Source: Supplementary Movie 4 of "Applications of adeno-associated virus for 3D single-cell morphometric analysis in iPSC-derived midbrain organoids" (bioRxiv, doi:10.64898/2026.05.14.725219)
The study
The authors label cells in living, intact human midbrain organoids with adeno-associated viruses (AAVs) carrying fluorescent reporters, image them by confocal microscopy, and reconstruct and measure single cells in 3D.

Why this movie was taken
It is the live time-lapse part of the study. One organoid (cell line not stated for this movie) was transduced with AAV2/Retro-gfaABC1D-eGFP; green is eGFP driven by an astrocyte promoter, which the authors note may not be entirely exclusive. Imaging began 7 days after transduction; the same region was imaged at 41 time points over 72 h, with a 20x objective and z-stacks of about 200 µm depth. The methods give 15 min intervals for the first 2 h, then 2 h intervals. The printed clock (0 to 39 s) appears to count frames, not real time. Small spheres and coloured lines are software tracking overlays; line colour codes time, from blue/purple (early) to red (late). Single panel; scale bar 50 µm.

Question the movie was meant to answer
What, if anything, happens to the position and shape of the eGFP-labelled cells during the recording?

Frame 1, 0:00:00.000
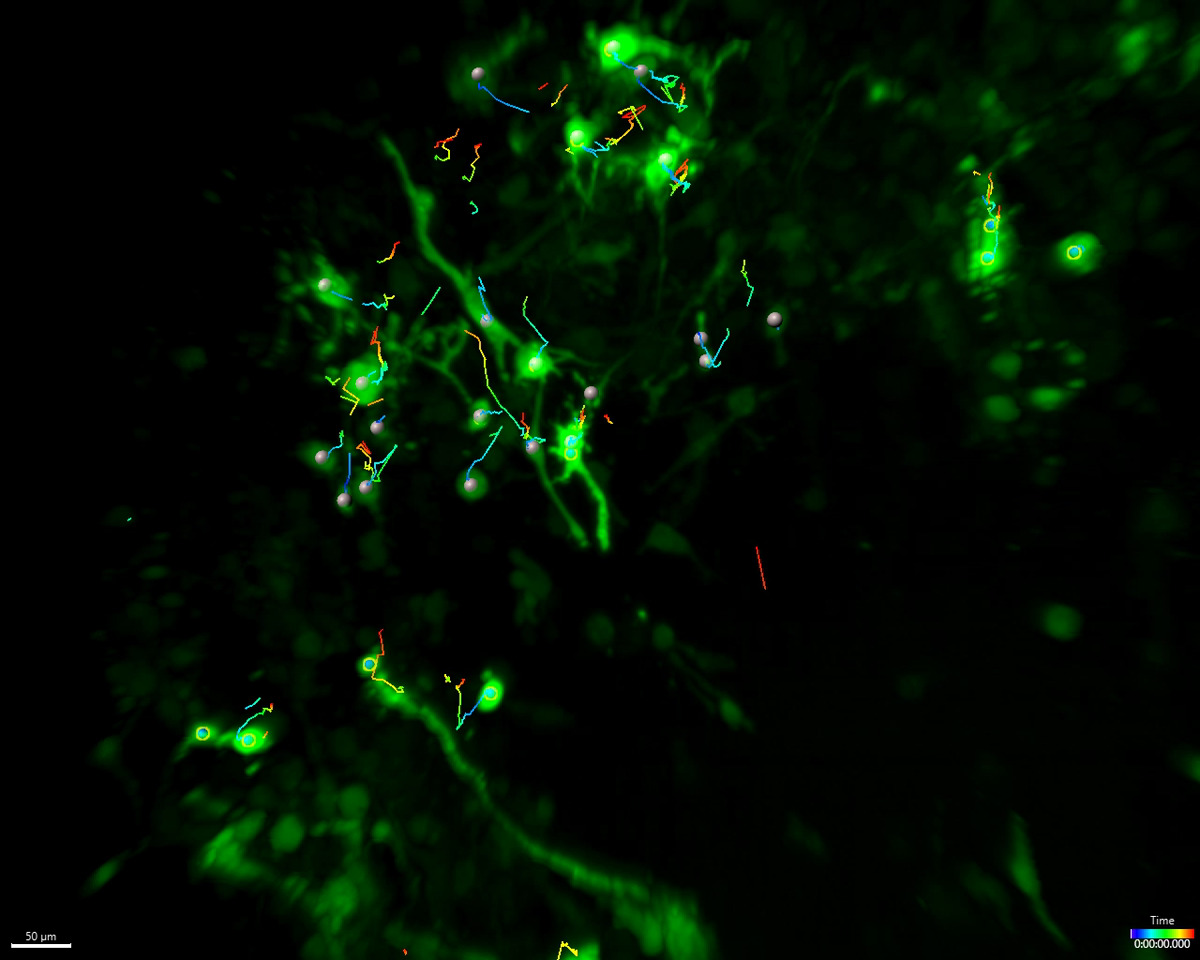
The system is a living human midbrain organoid, a 3D tissue in which iPSC-derived neural progenitors give rise to neurons and glia. AAV delivered the eGFP gene to some of its cells, and those that drive the gfaABC1D promoter fill their cytoplasm with eGFP, so single cells stand out from unlabelled neighbours. This promoter, a compact form of GFAP's, favours astrocytes, but in other systems GFAP-type promoters can also be active in radial glia and progenitors, so the label alone does not settle identity.

Seven days after transduction, expression is established but mosaic. Near the centre, one bright cell bears short, spiky processes around its soma plus a thicker one about 90 µm long, as an astrocyte still maturing might. Close by and in the lower tissue, thick processes run 200-300 µm with little branching, reminiscent of radial glia. Other cells look round and process-poor; they could be immature, rounding up under stress, or have processes too dim or deep to see.

Astrocytes usually hold their somata in place while remodelling fine processes, whereas progenitors and immature glia can migrate. The recording tests which happens here. The tracks already drawn cover later times, so they are not movement yet, and shared displacement would suggest tissue drift or growth rather than migration.

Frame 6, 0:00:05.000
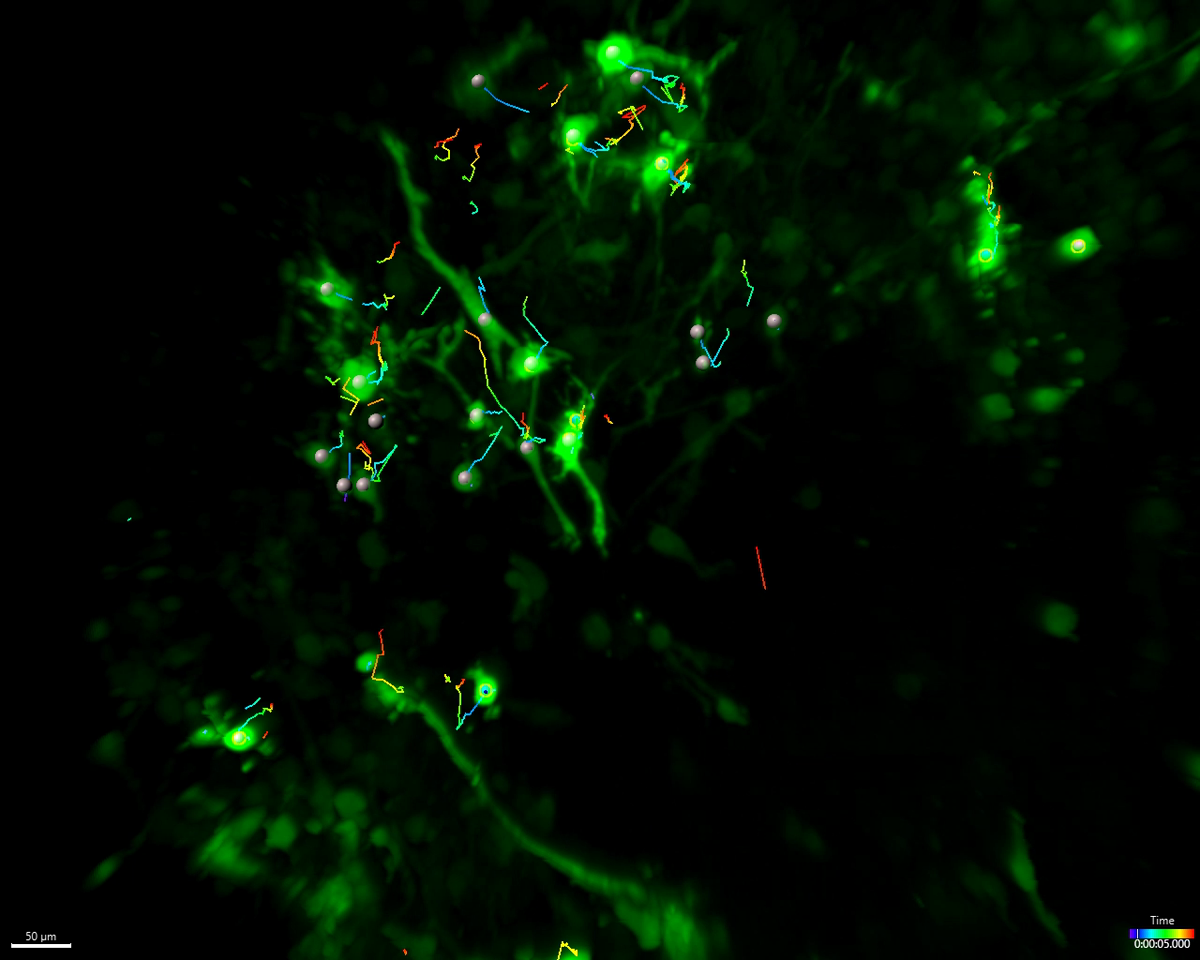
Over this interval, about 75 minutes if the 15-minute sampling applies, the labelled network largely holds its architecture while small protrusions already turn over. The spiky central cell keeps its soma in place and its thick lower process, and the 200-300 µm processes retain their length and course. That persistence suggests stable cytoskeletal support and attachment to surrounding tissue. In contrast, between the lower-left pair a small bud becomes a forked arm about 30 µm long within roughly 45 minutes, a speed that fits actin-driven protrusion.

Several somata shift by a few micrometres. The bright lower-left cell creeps roughly 8 µm toward its dim neighbour, and one dim cell in the left-hand cluster is displaced about 12 µm. Neighbouring regions shift in different directions, so a single rigid drift of the organoid cannot explain everything. Local tissue deformation or slow actomyosin-driven soma movement could; this early in the recording they cannot be told apart.

Some tracking markers vanish while the cells beneath them remain, as in the small lower-left cell, so their loss here means missed detection rather than death.

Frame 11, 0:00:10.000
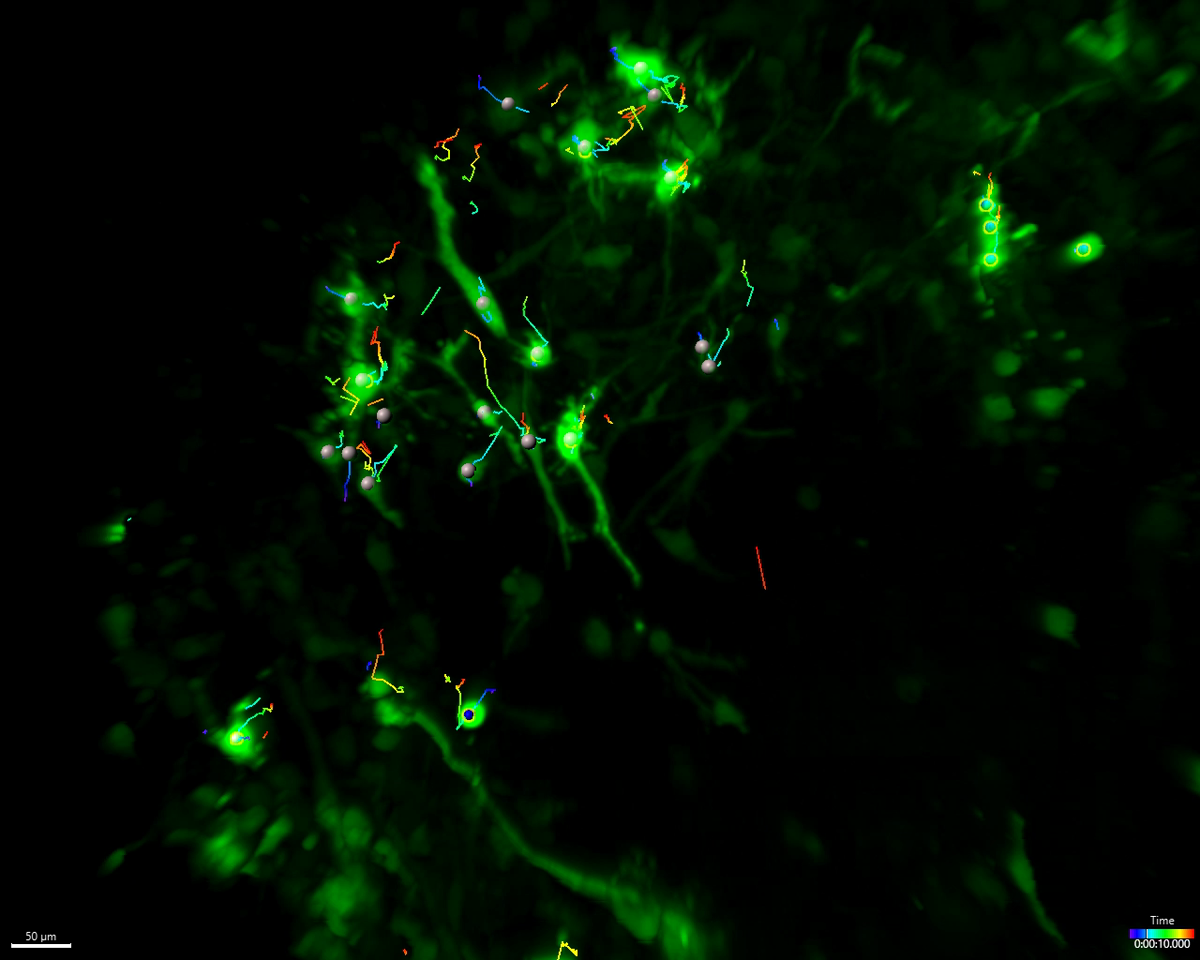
The labelled cells are now visibly remodelling. The spiky central cell keeps its soma in place while its thick lower process lengthens from roughly 95 to 130 µm and thins toward the tip, as expected of microtubule-supported outgrowth led by an actin-rich tip. The thick radial-glia-like process above it does the opposite: it shortens by about 40 µm, drawing in at both ends and opening a gap to the round cell it had abutted. Retraction is likely, though tilting in depth could also shorten its outline.

Most of the change appears in the last two frames. If sampling switched to 2 h intervals near here, this reflects longer gaps between images (about 5 h in all), not sudden activation.

Somata along the upper-left margin shift inward together by 13-30 µm, least in the deeper cells, which favours local tissue compaction. In contrast, the round cell above the long lower process moves about 25 µm the other way, and a dim left-cluster cell moves a similar distance upward, while cells farther right barely move, so some individual migration is plausible.

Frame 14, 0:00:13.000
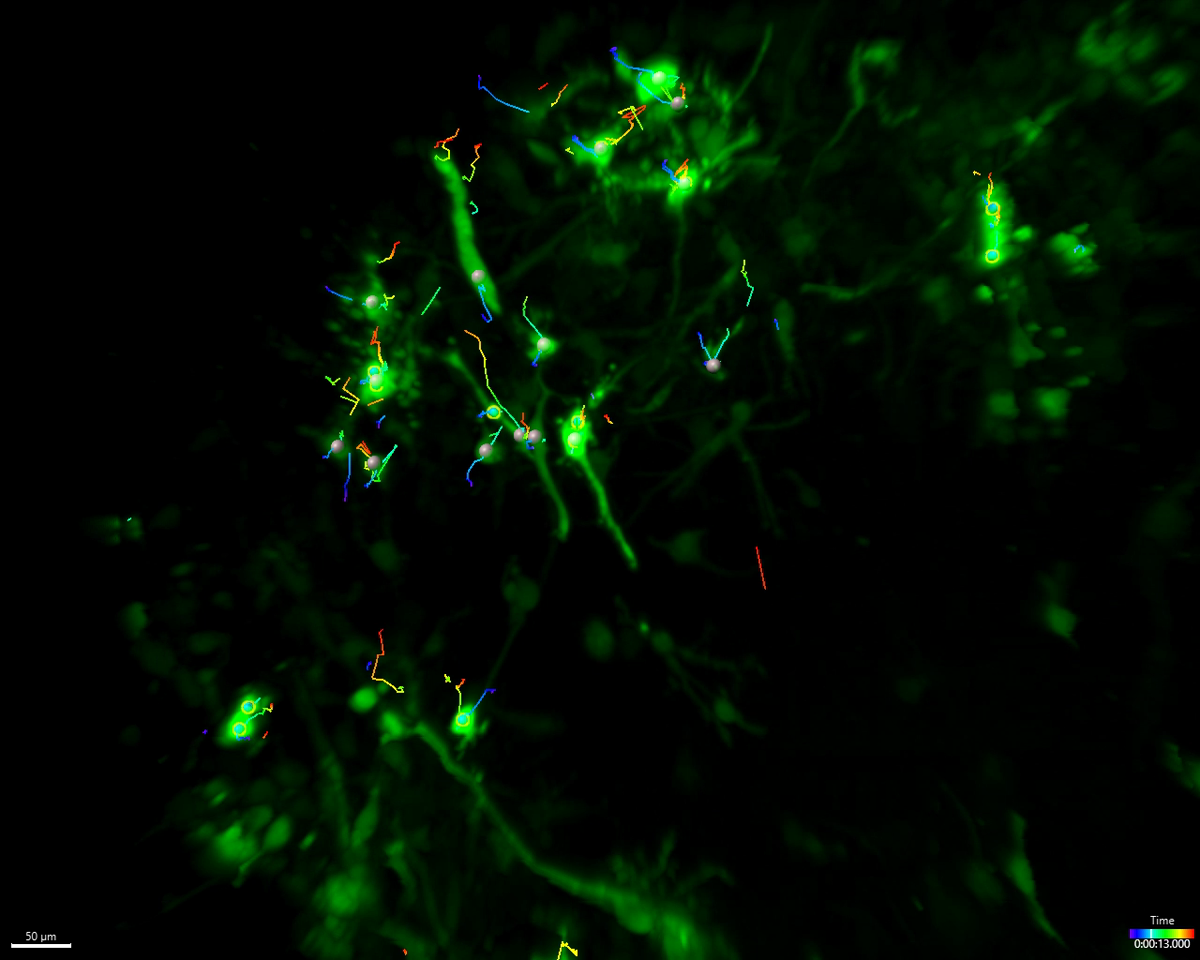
Process outgrowth gives way to retraction over roughly 6 h, if sampling is now every 2 h. The spiky central cell's long process pauses, then loses about 15 µm of its recent gain. The neighbouring process briefly reaches further, then withdraws nearly 40 µm and ends in a blunt tip, as when the actin-microtubule balance shifts toward contraction. The thick radial-glia-like process loses another 25-30 µm, mostly from its lower end, so retraction is now more convincing, although tilt remains possible.

The upper-left margin keeps moving inward by 10-18 µm while tissue farther right stays nearly still, which supports compaction. On top of this, a dim cell left of the central pair advances steadily by about 22 µm, when its nearest neighbour moves only 8, so it is probably migrating itself.

An isolated compact cell on the far right abruptly dims into a ragged cluster and stays that way. Fragmentation during death is likely, but respreading or a depth shift is possible.

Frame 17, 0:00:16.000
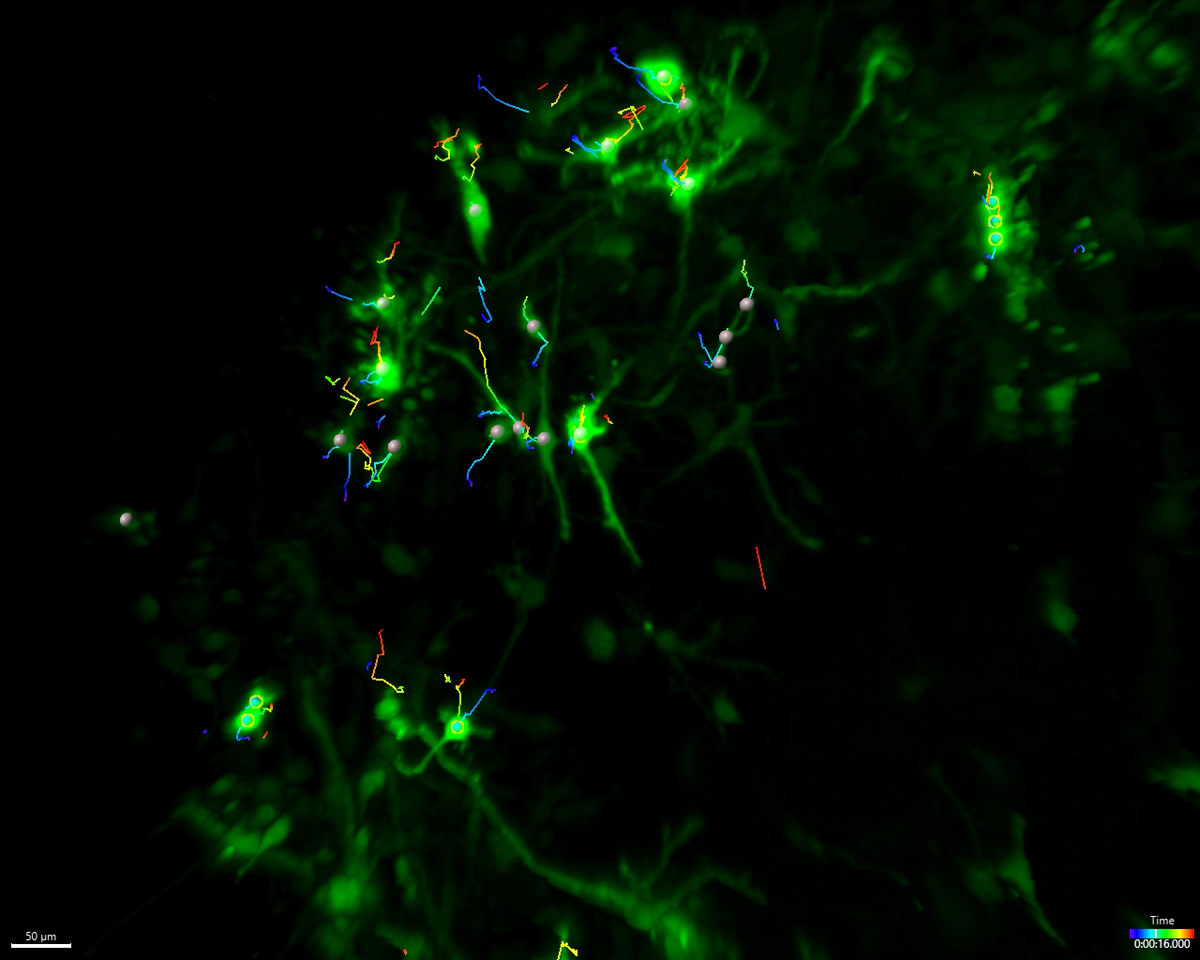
Over roughly another 6 h, the labelled cells remodel independently: some contract, others extend, and one begins to move. The thick radial-glia-like process collapses into a shorter, wider spindle: its lower end withdraws about 45 µm, fast then slowing, while its upper part thins and breaks up. Cytoplasm probably gathers into a contracting cell body, so tilt alone looks less likely, though stress remains possible.

Beyond the tip of the spiky cell's long process, a dim cell rounds up behind a curved leading process; in the last frame its body shifts about 35 µm into that process while surrounding deep tissue moves only 1-3 µm. This fits soma translocation in a migrating cell. A dim stellate cell nearby steadily extends a curved process by about 35 µm, consistent with outgrowth. The bright cell below turns a short stub into a hooked process about 60 µm long, mostly in the last frame; rapid extension, or an existing branch coming into view, could explain it. The spiky cell's long process stops retracting.

Compaction along the upper-left margin slows to about 4-9 µm, yet the dim cell left of the central pair advances another 18 µm, strengthening the case for migration. The fading far-right cell is now scattered remnants, favouring death.

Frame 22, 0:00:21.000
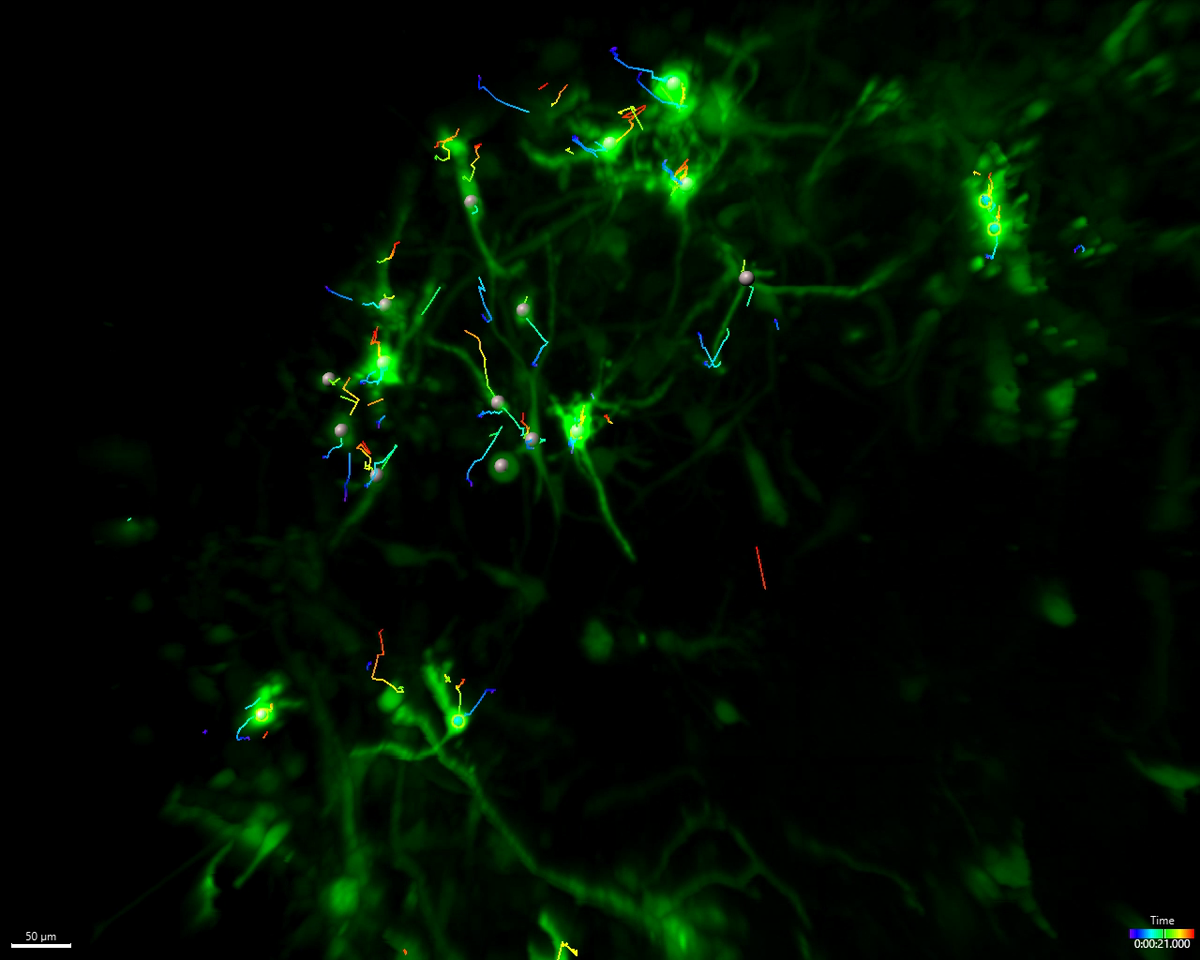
Two deep cells now translocate along their own processes while most bright somata stay anchored, over roughly 10 h. The dim cell beyond the spiky cell's process keeps moving into its leading process, travels about 100 µm and settles as an elongated wedge by the end. The dim stellate cell nearby loses its rounded body at the branch point as its curved process thickens into a 65 µm rod, so its soma has probably moved about 60 µm into that process. Surrounding deep tissue shifts by about 1 µm, so these look like migration. In developing mouse cortex, astrocyte progenitors also migrate, fast and irregularly (PMC9630450), but neuronal precursors are not excluded here.

Elsewhere, shape changes reverse. The contracted spindle of the former radial-glia-like cell slims and, late in the interval, sends a thin process down to a small fork. My suspicion of stress now weakens: the collapse was probably reversible contraction followed by regrowth. The bright cell below straightens its hooked process into a branch about 85 µm long and raises a second, thick arm. Both persist across frames, favouring real outgrowth.

The spiky central cell keeps its long process. Margin compaction has nearly stopped, yet a left-cluster cell turns back about 28 µm. The dim cell left of the central pair stalls, then its track breaks, so its continued migration is unproven.

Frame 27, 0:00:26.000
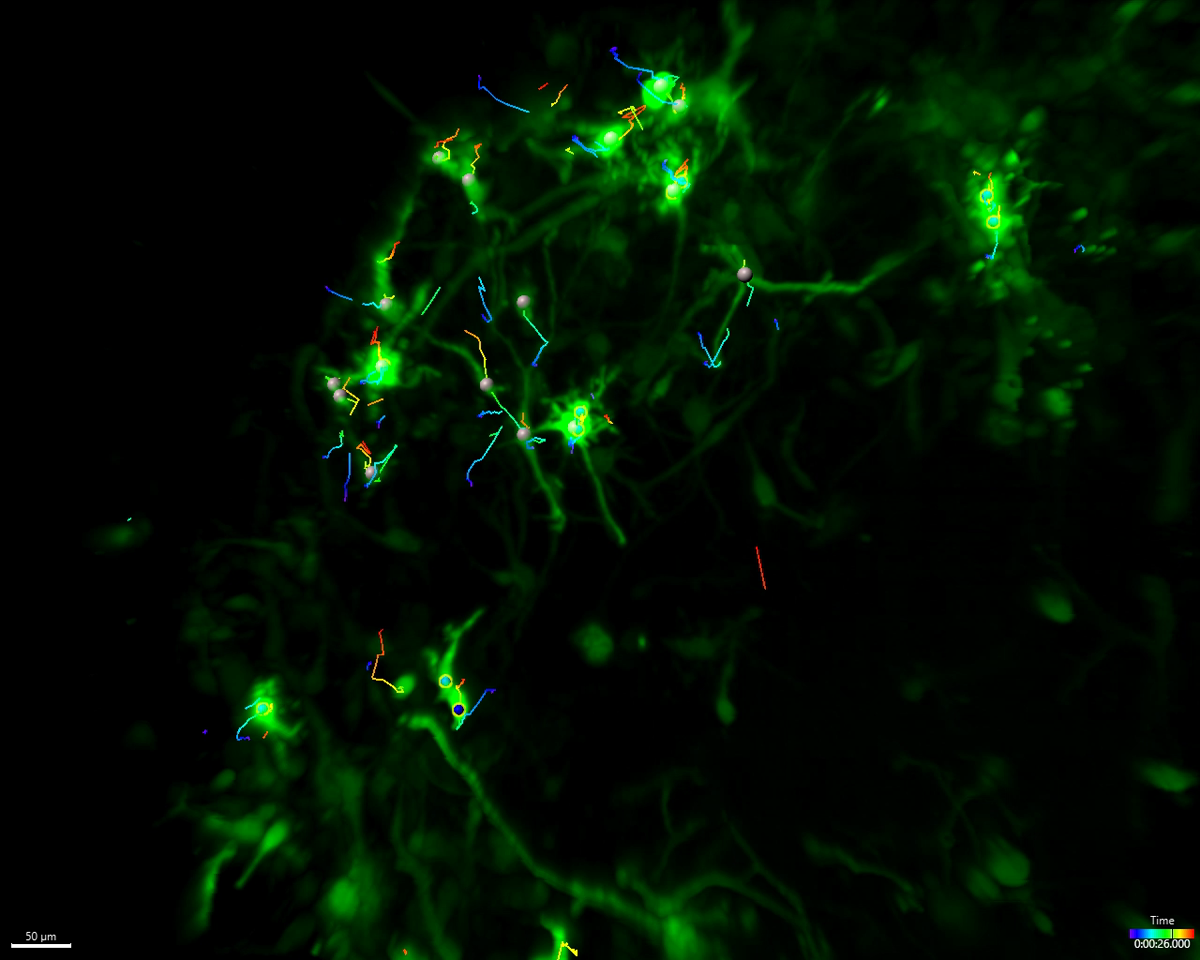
The labelled cells are redistributing their processes while most bright somata stay near their positions. Over roughly 10 h the spiky central cell becomes more star-shaped, spreading short projections on all sides as its long process thins and shortens by about 15 µm. It may be shifting from one dominant process toward a stellate, astrocyte-like form, although this is also within its earlier fluctuation.

The bright cell below changes polarity: its side branch thins to a thread with a swollen end and is gone by the end, while its upper arm reaches about 95 µm. I read that branch's persistence as lasting growth, but it was transient. The thick process beside it remains and probably belongs to another cell.

The spindle-shaped cell's regrown process first straightens, then thins and fades as its soma broadens and retreats about 17 µm toward the margin. Deeper in, the rod-like cell regains a compact body with a thin process, and a rounded cell below it extends one too, so round shape alone need not mean stress.

A small round cell left of the central pair vanishes within one frame; death, respreading or a depth shift could explain it.

